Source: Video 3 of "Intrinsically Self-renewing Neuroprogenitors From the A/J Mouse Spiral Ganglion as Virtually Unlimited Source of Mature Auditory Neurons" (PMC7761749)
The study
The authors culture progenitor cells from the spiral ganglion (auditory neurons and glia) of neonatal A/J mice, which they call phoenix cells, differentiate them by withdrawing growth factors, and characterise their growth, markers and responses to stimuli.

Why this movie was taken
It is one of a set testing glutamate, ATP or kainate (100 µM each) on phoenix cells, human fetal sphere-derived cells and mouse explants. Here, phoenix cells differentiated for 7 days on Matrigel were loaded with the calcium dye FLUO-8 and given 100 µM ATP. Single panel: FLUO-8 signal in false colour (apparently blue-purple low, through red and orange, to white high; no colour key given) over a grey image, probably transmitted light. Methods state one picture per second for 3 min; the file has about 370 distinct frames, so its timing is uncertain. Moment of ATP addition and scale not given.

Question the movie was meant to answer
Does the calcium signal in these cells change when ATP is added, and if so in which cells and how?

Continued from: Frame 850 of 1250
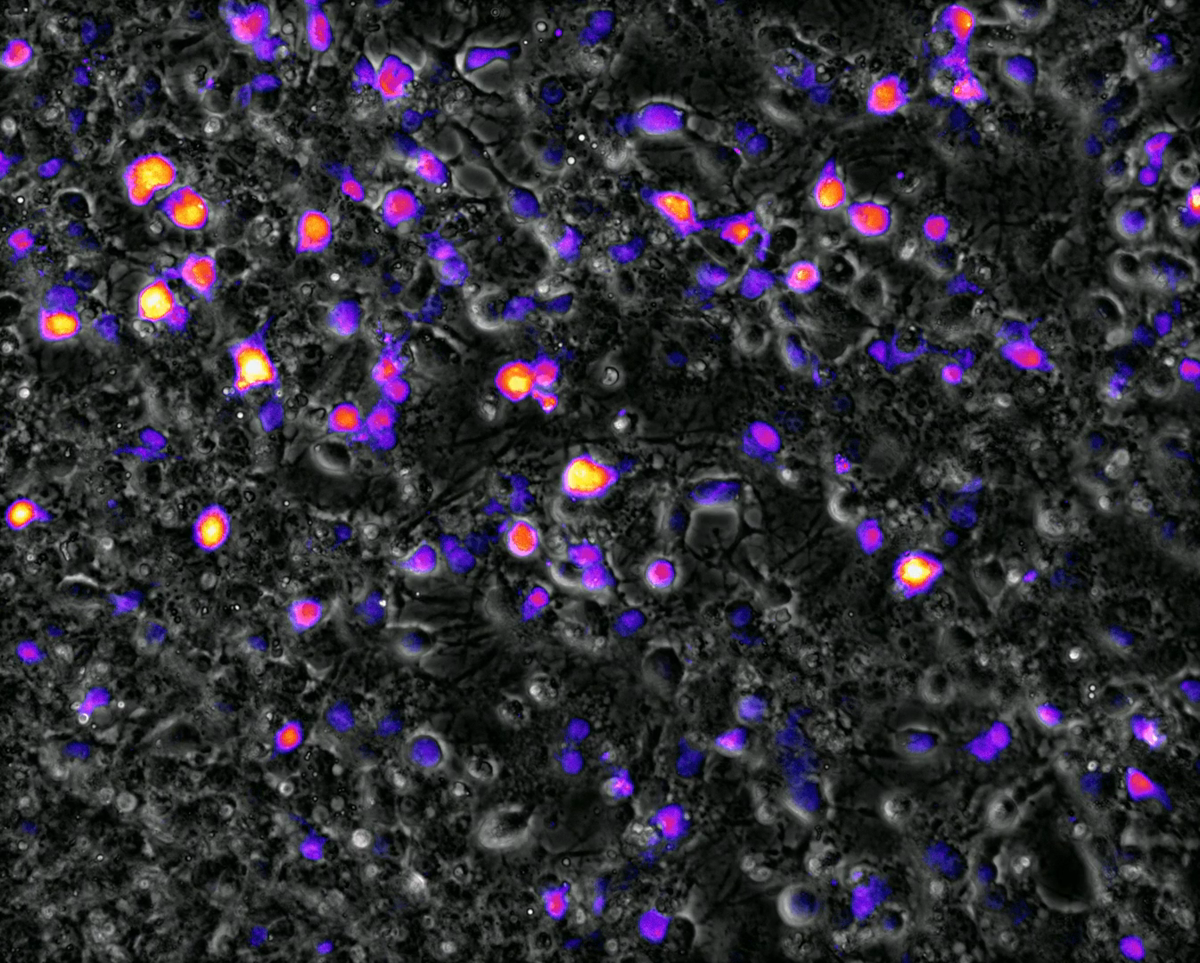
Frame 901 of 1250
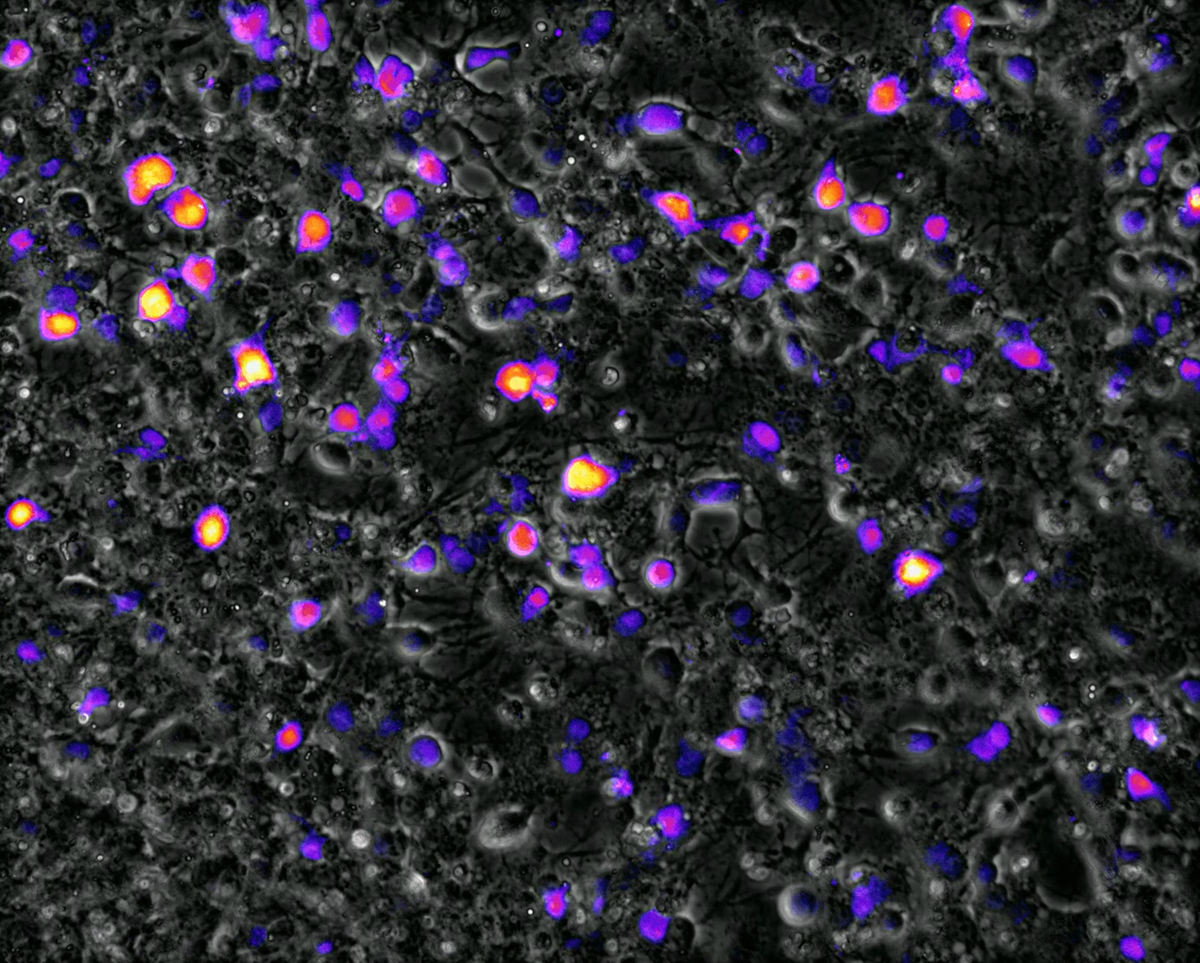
The ATP response is subsiding, with no new cells recruited. The culture holds unchanged until a small step at the end, because most of this stretch is one held image. In that step the round cell beside the vertical chain, the oval central cell below the lobed one and roughly half of all labelled cells lose FLUO-8 signal in place.

Repeated losses in the same fixed cells fit pumps and store uptake gaining on a shrinking calcium entry, although dye loss or bleaching could contribute. The strongest responders, including the lobed cell and the late recruit at the far left margin, stay high, so clearance differs between cells, or saturation hides their fall.

A few cells move the other way. The elongated cell in the upper left adds another small gain to its earlier ones, and a small cell in the lower centre also creeps up. Each gain is slight, but the repeats make a slow climb, unlike the abrupt jumps of the main response. Slow leak of calcium into the cell, or gradually failing clearance, would fit this better than a sudden store release.

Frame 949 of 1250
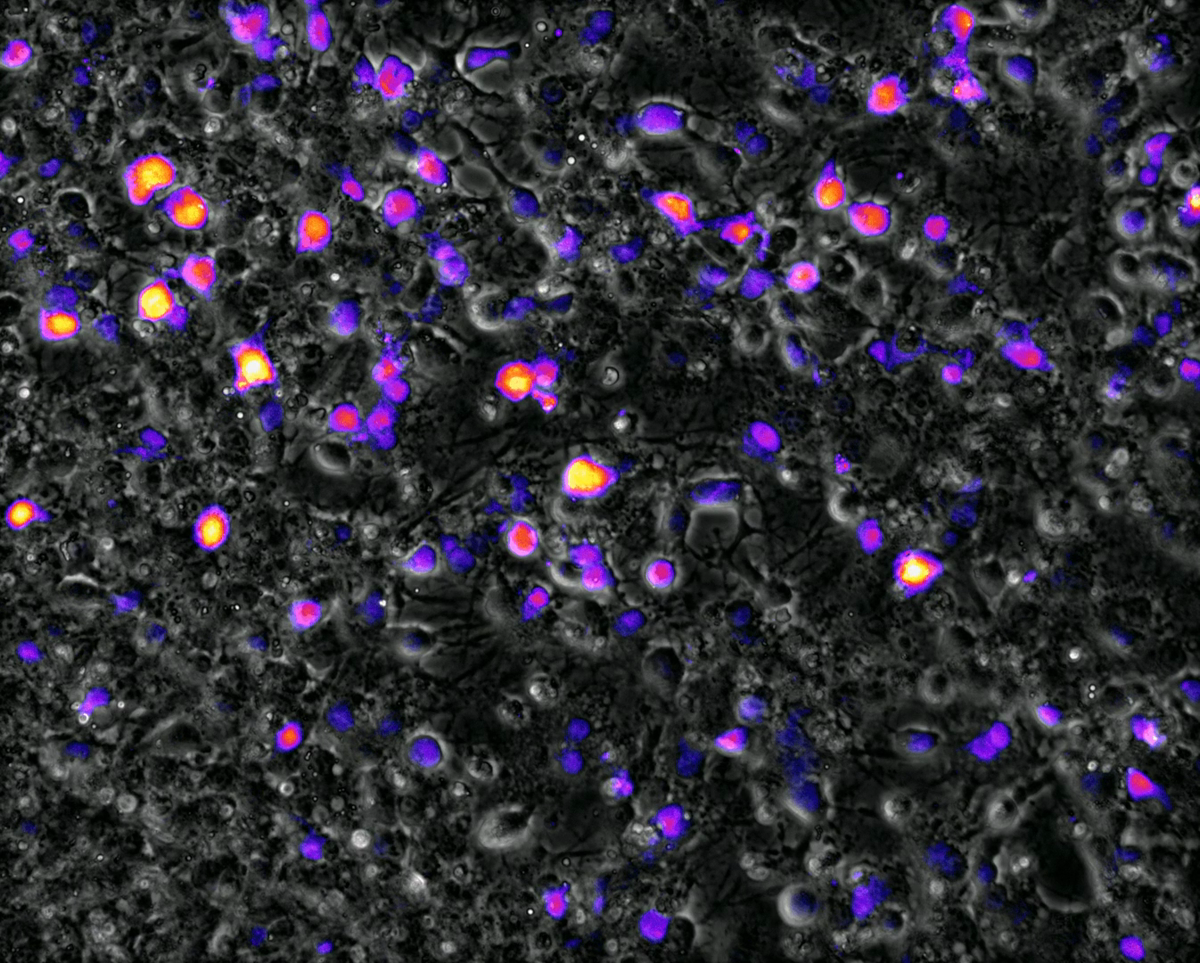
The culture shows no calcium change over this interval. The round cell beside the vertical chain stays at the moderate FLUO-8 level it had just fallen to, the strongest left-hand responders and the lobed central cell remain high, and no silent cell joins.

Because the fine grey texture of the cells is also unchanged, this is one held image rather than a balance between calcium entry and pumping. The hold therefore neither interrupts nor confirms the slow decline, and it gives no measure of how fast these cells clear calcium. The responders at this moment span a range rather than two groups: most have lost part of their signal, some nearly all of it, and the brightest are only a little below their peaks. Different peak calcium, weaker pumping, longer-lasting entry through P2X or store-operated channels, or injury could set where a cell sits in that range, and near-saturated signal would make the early part of a fall look too small.

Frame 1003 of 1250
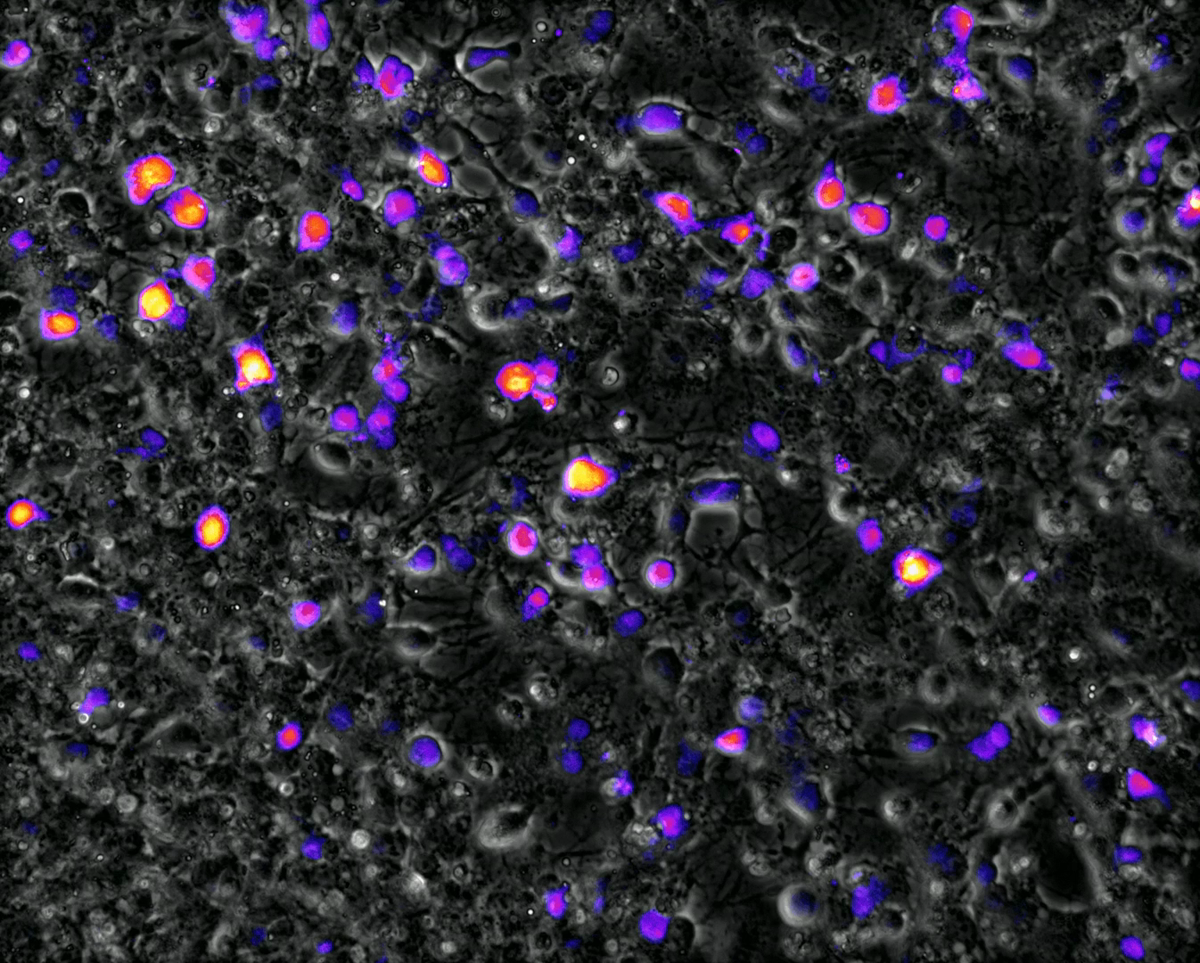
Calcium keeps subsiding across most of the culture, including the strongest responders. The round cell beside the vertical chain loses FLUO-8 signal over successive steps, falling close to the level of the chain. The paired cells in the upper left, the late recruit at the far left margin and the lobed central cell all dim in place. The brightest cells probably started higher or clear calcium more slowly, although bleaching or dye loss could contribute.

Against this trend, the elongated cell in the upper left, beside a large cell without detectable signal, steepens its slow climb and goes from moderate to high without moving. The small lower-central cell also gains a little in each step. These rises argue against uniform dye loss. Because they build over many images instead of jumping, sustained calcium entry or failing clearance fits better than a single store release. The unlabelled neighbour shows that contact alone does not spread the response. A patch near the lower right margin brightens slightly, but it changes shape as it does so.

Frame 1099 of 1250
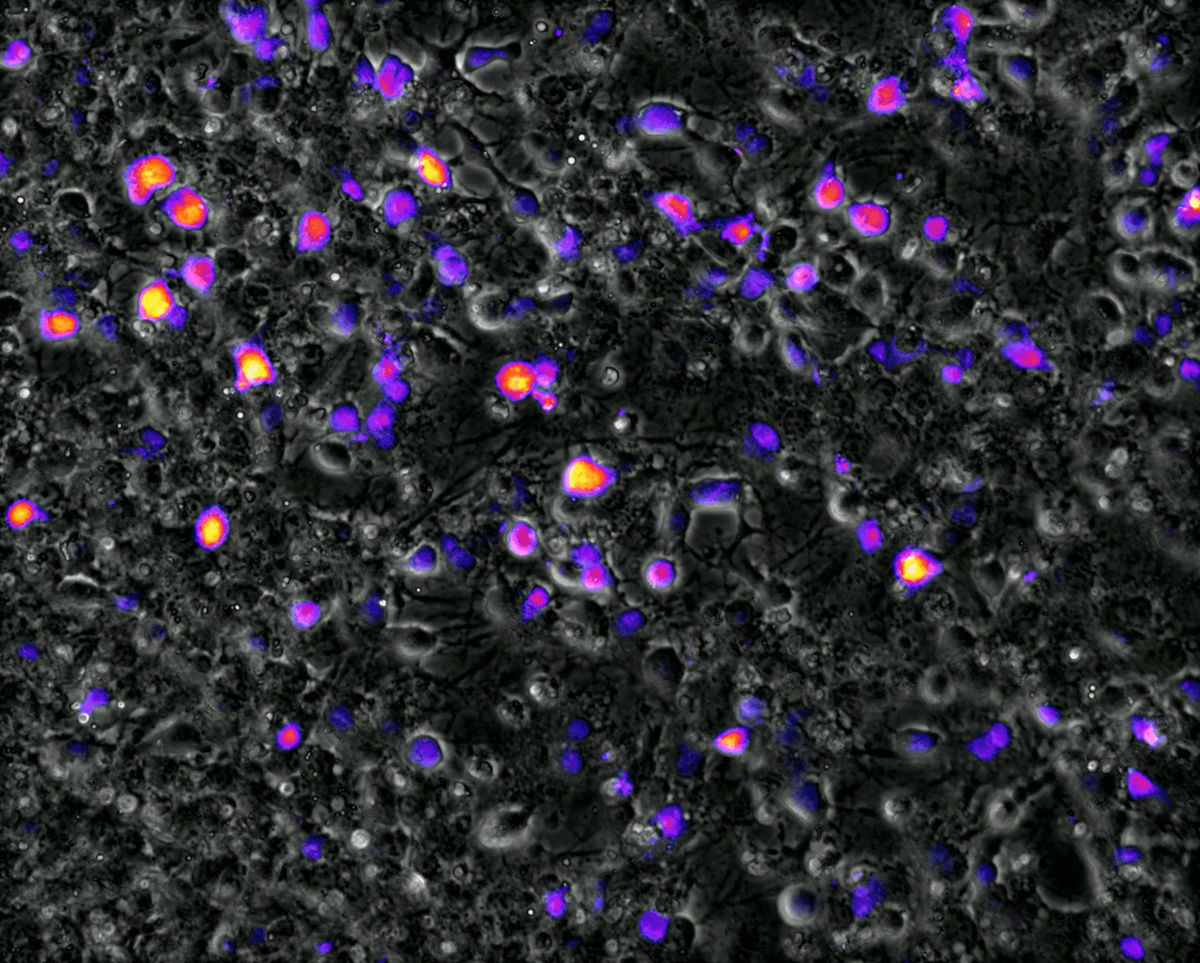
The culture continues its slow calcium decline while two cells keep gaining. After an unchanged stretch, one step midway leaves most labelled cells with slightly less FLUO-8 signal in place: the upper of the paired left-hand cells, the rounded cell to the right of that pair and the round cell beside the vertical chain, now close to the level of the chain itself. These shallow losses fit pumps and store uptake slightly outpacing calcium entry, though bleaching or dye loss could contribute to declines this small.

In the same step the elongated cell beside the unlabelled neighbour climbs again, by about a quarter, to near the brightest cells in the field. The small lower-central cell also rises clearly, from dim to moderate. Both have been climbing over several images, so neither is a brief release; continued entry or failing clearance probably drives them. The two lie far apart, which makes a shared local trigger unlikely.

The brightest left-hand and central cells remain well labelled, so recovery is still incomplete and uneven. The steady periods around the step are one held image each and give no reliable clearance rate.

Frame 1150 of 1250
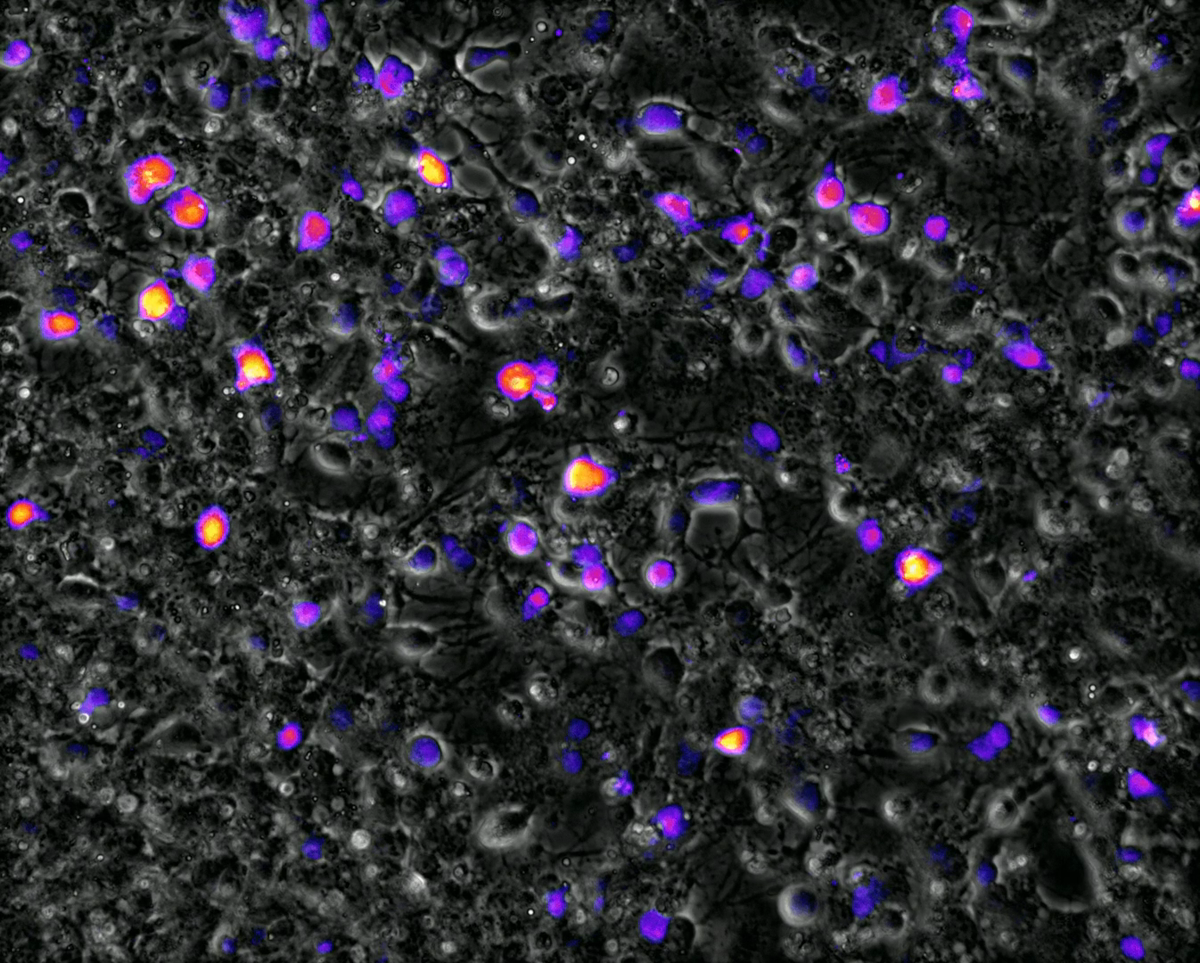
Calcium is still falling in most responders, but a few cells continue to gain it. The oval cell below the lobed central cell loses FLUO-8 signal in place, and the round cell beside the vertical chain drops again, to below the brighter chain cells. A wedge-shaped cell near the lower right margin, one of the late responders, also dims a little further. Its fall is as gradual as that of the early responders, as expected if entry wanes slowly and pumps take over, although dye loss could contribute.

By contrast, the small cell in the lower centre brightens in place over both steps to a high level, and the elongated cell beside its unlabelled neighbour rises in the first step and then holds. A faint cell near the upper left edge becomes weakly detectable. All three argue against bleaching alone; residual ATP, spontaneous activity or failing calcium control could drive them. The brightest left-hand responders are lower than before but still well labelled, so recovery remains uneven, with prolonged entry, weak clearance or damage all possible.

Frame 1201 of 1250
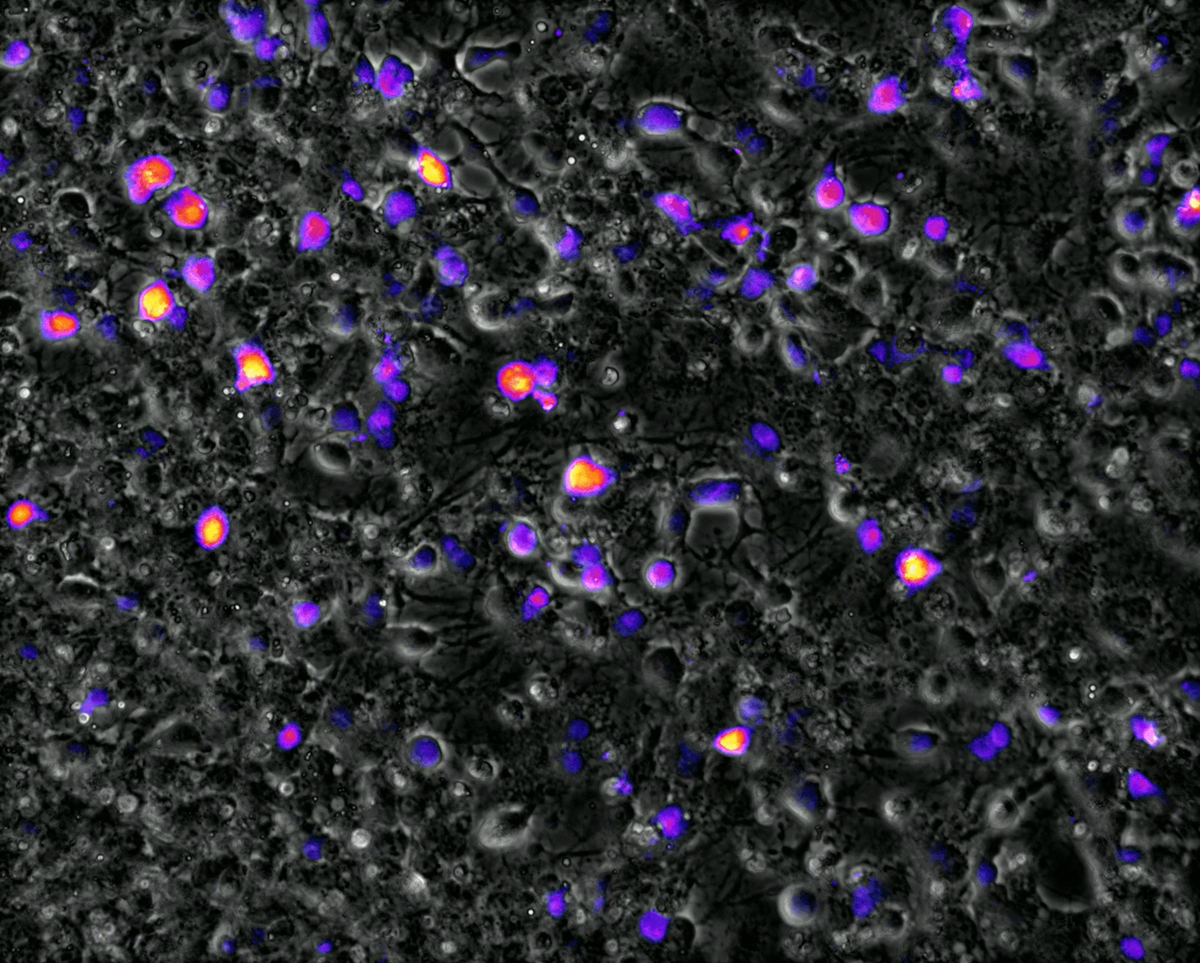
Calcium recovery creeps forward by one small step at the end of an otherwise unchanged interval, again one held image. The upper of the paired left-hand cells loses a little FLUO-8 signal in place, its lower partner changes by a similar small amount, and the elongated cell beside the unlabelled neighbour holds. No silent cell joins, and the small cell in the lower centre keeps its recent gain and may add slightly to it.

Such shallow losses fit pumps and store uptake slightly outpacing the remaining calcium entry. With no clear new rise in this step, bleaching or slow dye loss could explain the losses equally well. The brightest left-hand and central responders are still far above the levels they had before the culture-wide response. Prolonged P2X or store-operated entry could keep them there, as could clearance weakened by calcium overload; the movie cannot yet separate a slow recovery from lasting damage.

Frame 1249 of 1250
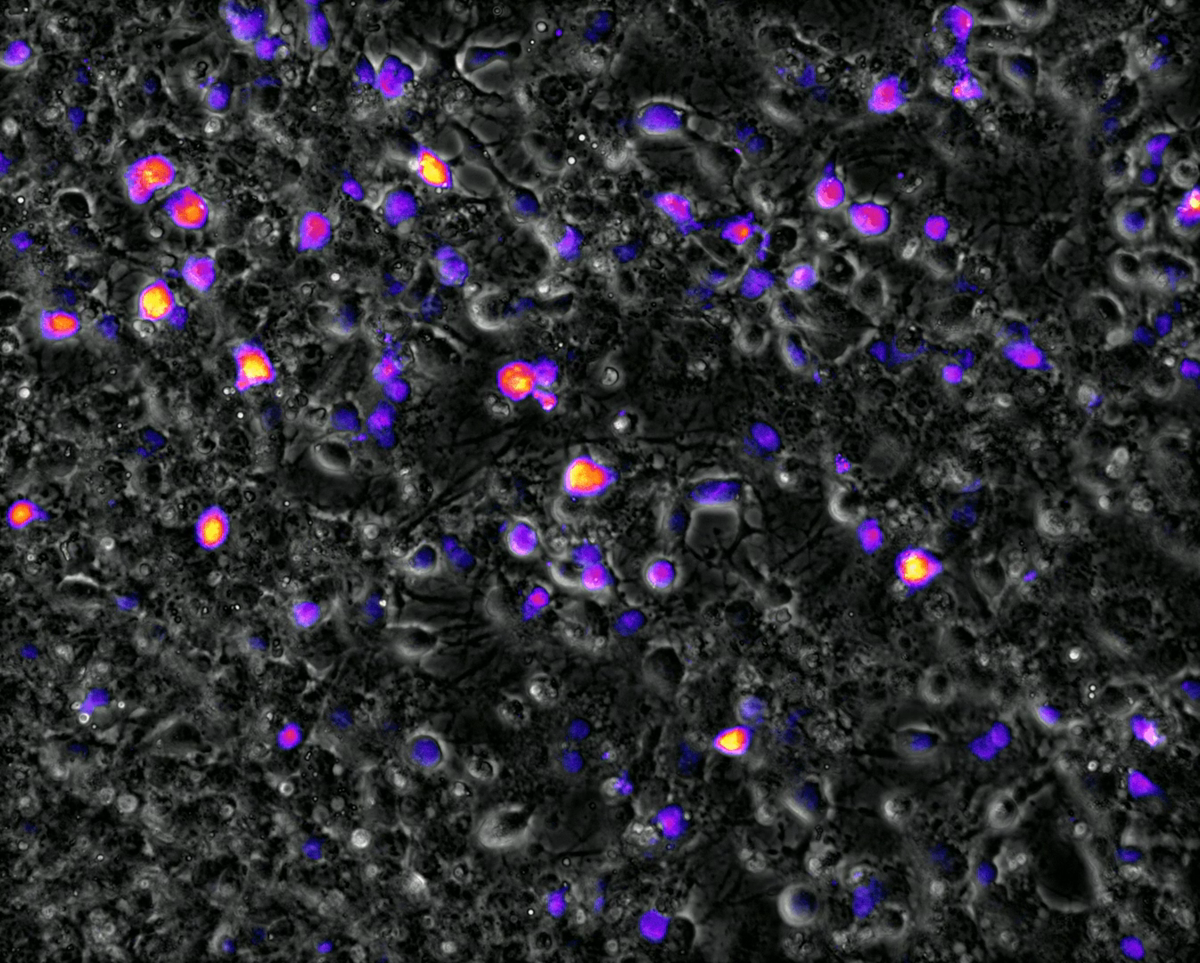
The culture shows no visible calcium change as the movie ends: the paired left-hand cells, the elongated cell beside its unlabelled neighbour and the lobed central cell hold their FLUO-8 levels, and no silent cell joins. The grey texture is also unchanged, so this is one held image and says nothing about whether recovery has stopped.

Over the whole movie, a scattered subset of attached cells raised calcium after the presumed ATP addition, with staggered onsets and no travelling front. Most then declined, and about half lost nearly all of their rise, while roughly a fifth keep more than half of it. Delayed P2Y-driven release plus continued entry would fit, but without receptor blockers or calcium-free medium the routes cannot be separated. The companion kainate movie, in which almost no cells respond, makes flow alone a less likely cause, but no ATP-free vehicle movie excludes it, and injury remains possible for some cells. Many cells never became detectable; they may lack receptors or dye, and the dye cannot show whether responders are neuron-like or glia-like.

